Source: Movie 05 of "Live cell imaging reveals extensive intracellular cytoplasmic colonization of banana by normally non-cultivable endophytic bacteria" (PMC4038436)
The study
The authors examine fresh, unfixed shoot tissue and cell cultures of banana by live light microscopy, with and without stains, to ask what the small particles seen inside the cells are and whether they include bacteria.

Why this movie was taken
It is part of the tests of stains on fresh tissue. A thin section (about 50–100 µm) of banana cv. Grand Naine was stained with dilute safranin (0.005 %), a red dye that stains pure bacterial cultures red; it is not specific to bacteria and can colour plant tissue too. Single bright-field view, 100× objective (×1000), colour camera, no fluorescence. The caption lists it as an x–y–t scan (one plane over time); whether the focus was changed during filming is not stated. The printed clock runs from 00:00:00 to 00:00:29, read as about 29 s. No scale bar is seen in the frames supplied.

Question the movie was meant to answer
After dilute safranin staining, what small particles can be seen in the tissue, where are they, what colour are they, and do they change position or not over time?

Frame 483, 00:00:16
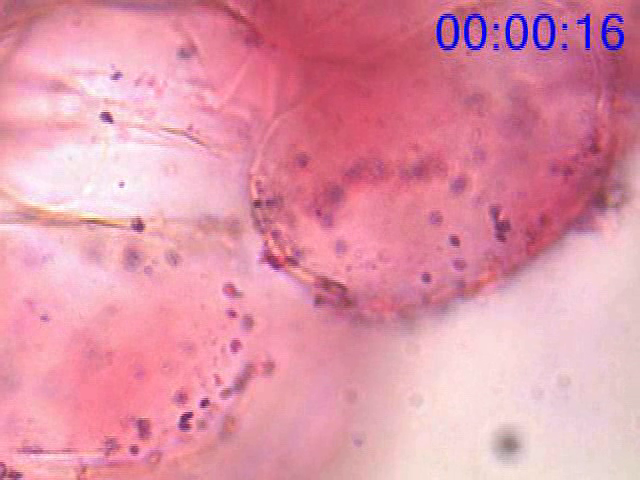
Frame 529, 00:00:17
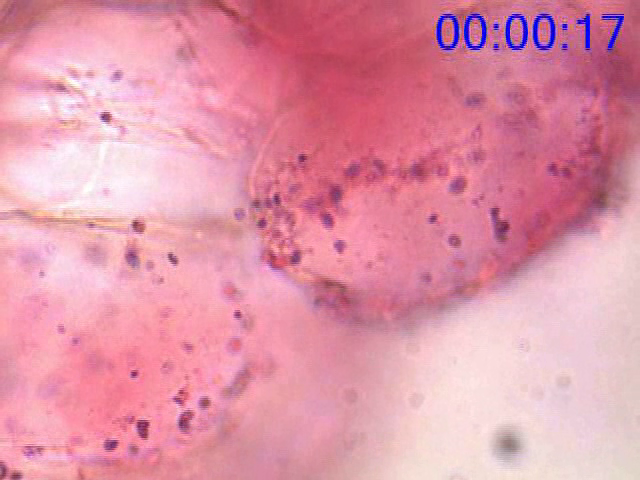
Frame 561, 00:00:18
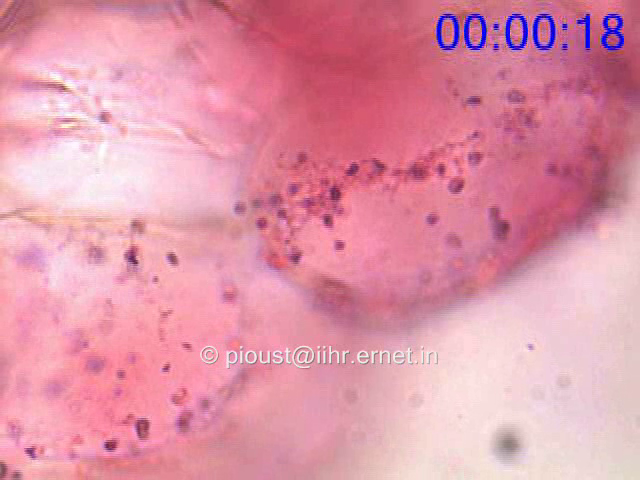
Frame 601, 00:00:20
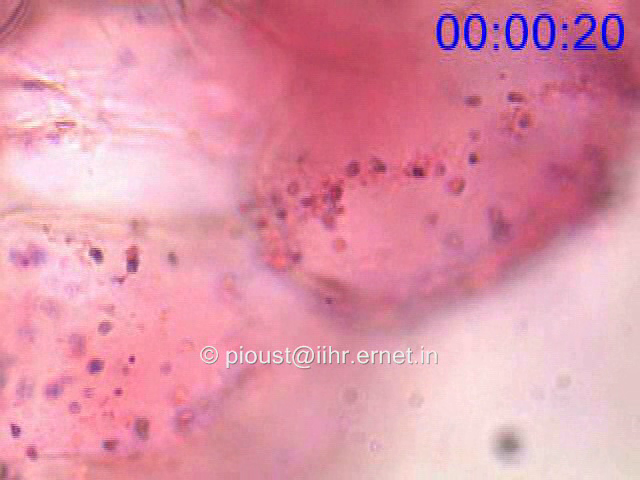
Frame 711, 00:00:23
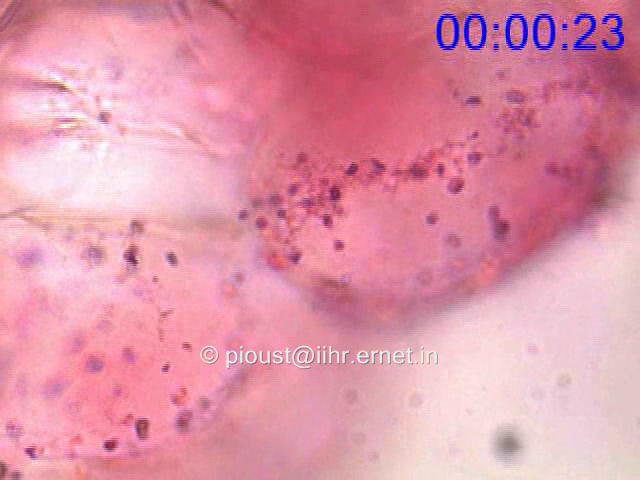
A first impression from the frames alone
The fixed arc follows a border between a deeper-stained and a paler region of the cell. Seen: as the arc resolves at 16-20 s and again at 23-24 s, the area toward the tissue is more strongly tinted than the area between the arc and the free lower wall, and the line of bodies and grains lies along much of that border. The arc is already a smudge near it in the first frames. Inference: the arc may be a boundary rather than a strand across one vacuole. It could be the edge of a retracted protoplast, a border between vacuole compartments, or the line where another cell lies against this one in the thick section. The last option would put its bodies at a cell-cell contact rather than in cytoplasm.

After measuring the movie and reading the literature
Arc of stained bodies follows cell's curved face
In one stained banana cell, focusing up and down shows that the arc of dark bodies is the inner end of a curved layer rising from the cell's free edge, while the darker red beside the arc borders only its left third and may partly be neighbouring tissue seen through the cell.

What could not be tested comes first: no wall or membrane stain, no calibrated depth, no second comparable movie. The cause of the arc and the side of the wall on which its bodies lie are therefore open. Everything below concerns one cell.

The first reader saw a deeper-stained region on the tissue side of an arc of bodies and a paler one on the free side, and suggested a boundary rather than a strand across a vacuole.

The pixels support part of this. On the left third of the arc the tissue side is darker by about 0.08-0.11 OD units while the arc is resolved, in over 90 % of columns. On the other two-thirds the difference vanishes or reverses, and shifted copies of the curve separate the tints as well or better. 'Along much of that border' is too strong. Part of the edge is the arc's own stained band, with a paler dip just above it.

Where the deep tint comes from is undecided. In 2 of 5 segments of the upper-left wall it is as dark outside the cell as inside, as red tissue above or below would give. In 3 of 5, nearest the arc's left end, OD rises gradually inward, and another red patch ends near the free wall. The tint difference persists when the arc is out of focus, which stained sap and other tissue would both do.

The position of the arc is clearer. The movie is a two-way focus sweep, so each body's sharpest frame ranks its depth, and the passes agree. Across 46 bodies, depth changes smoothly from the free wall inward and levels off at the arc (rho 0.90). The arc is the inner end of a curved sheet following the cell's face. In mid-plane the outline encloses both sides, with jittering specks on both. This disfavours a retracted protoplast but does not prove one uninterrupted vacuole.

At the free wall some dark bodies stand on the medium side: 7 of 19, 9 of 20 and 6 of 22 in three windows. The last window also had 8 inside, so the evidence is mixed. If the arc belongs to an outer layer, its bodies may gather where the dome meets the next cell; that is inference, and no second wall is resolved. Organelles just inside the wall fit the same geometry and are the main rival.

The paper uses the movie only to show retained motility, and its safranin panels show another field. The nearest opened paper places boundary particles inside the wall. Interest is low to modest: mostly geometry and projection.

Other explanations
(a) Cortical cytoplasm just inside the wall, with organelles thicker along one line. For: same dome geometry, common arrangement in plant cells (established knowledge), and 8-11 rim bodies per window lie on the wall line and cannot be assigned a side. Against: 6-9 per window stand on the medium side. About 40 %; it shares the dome with the outer-face reading (about 30 %).
(b) Retracted protoplast edge. For: the lower-left cell shows a pale contour outside a darker line with bodies near both, and the tint rises inside 3 of 5 wall segments. Against: specks jitter on both sides of the arc line in mid-plane, bodies continue smoothly in depth into the free region, and no protoplast edge at the arc was seen in the mid-plane frames inspected. About 10 %.
(c) Border between vacuole compartments. For: the residual left step. Against: no membrane line. Free passage of specks is NOT shown: only one short track per window straddled the traced line, at far left. About 8 %.
(d) Strand across one vacuole. Against: the arc's bodies continue the depth curve of the surface layer. About 10 %.
(e) Pure imaging artefact. Rejected: two passes agree, drift is small, and the printed mark lies below the arc.

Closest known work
Nearest opened: PMC4455319 (passages), same group and tissue; particles along cell boundaries followed over z by SYTO-9 confocal and TEM, placed 'just inside the cell wall'. Same: a boundary layer of particles over depth. Left as new here: for one safranin cell, a depth ordering of 46 bodies linking rim and arc, and some rim bodies on the medium side.
PMC4038436 (opened): same movie; no arc or tint border.
PMC8967353 (opened, passages): dilute safranin on fresh sections of many plants; reports no obvious bacteria between cells.
PMC4844282 (opened, passages): plasmolysis review, reference for a retracted protoplast; no such edge identified here.
PMC7796084 and PMC7912260: search abstracts only, not opened.

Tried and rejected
Results that went against a reading:
- Tint border along the whole arc: rejected; holds on the left third only, and shifted curves do as well.
- Red wholly from other tissue: not shown; 3 of 5 wall segments have OD rising inward, and the lower-right red patch ends near the free wall.
- Sharpening as proof that the tint lies in the arc's plane: not usable, the slope is dominated by bodies and grains. Persistence out of focus does not separate stained sap from other tissue either.
- Speck crossing as a test of one lumen: inconclusive, one straddling track per window; in the arc's plane only 3 tracks.
- Hue: green/blue OD ratio nearly equal above and below at 547 (1.39, 1.42), no compartment signature.
- Outside bodies: frames 845-897 gave 6 outside, 8 on, 8 inside; focus differs there, but the count weakens the outside reading. At least two 'outside' detections near 20 px are faint. The one inside body in the first two windows is a blurred body that focuses later.

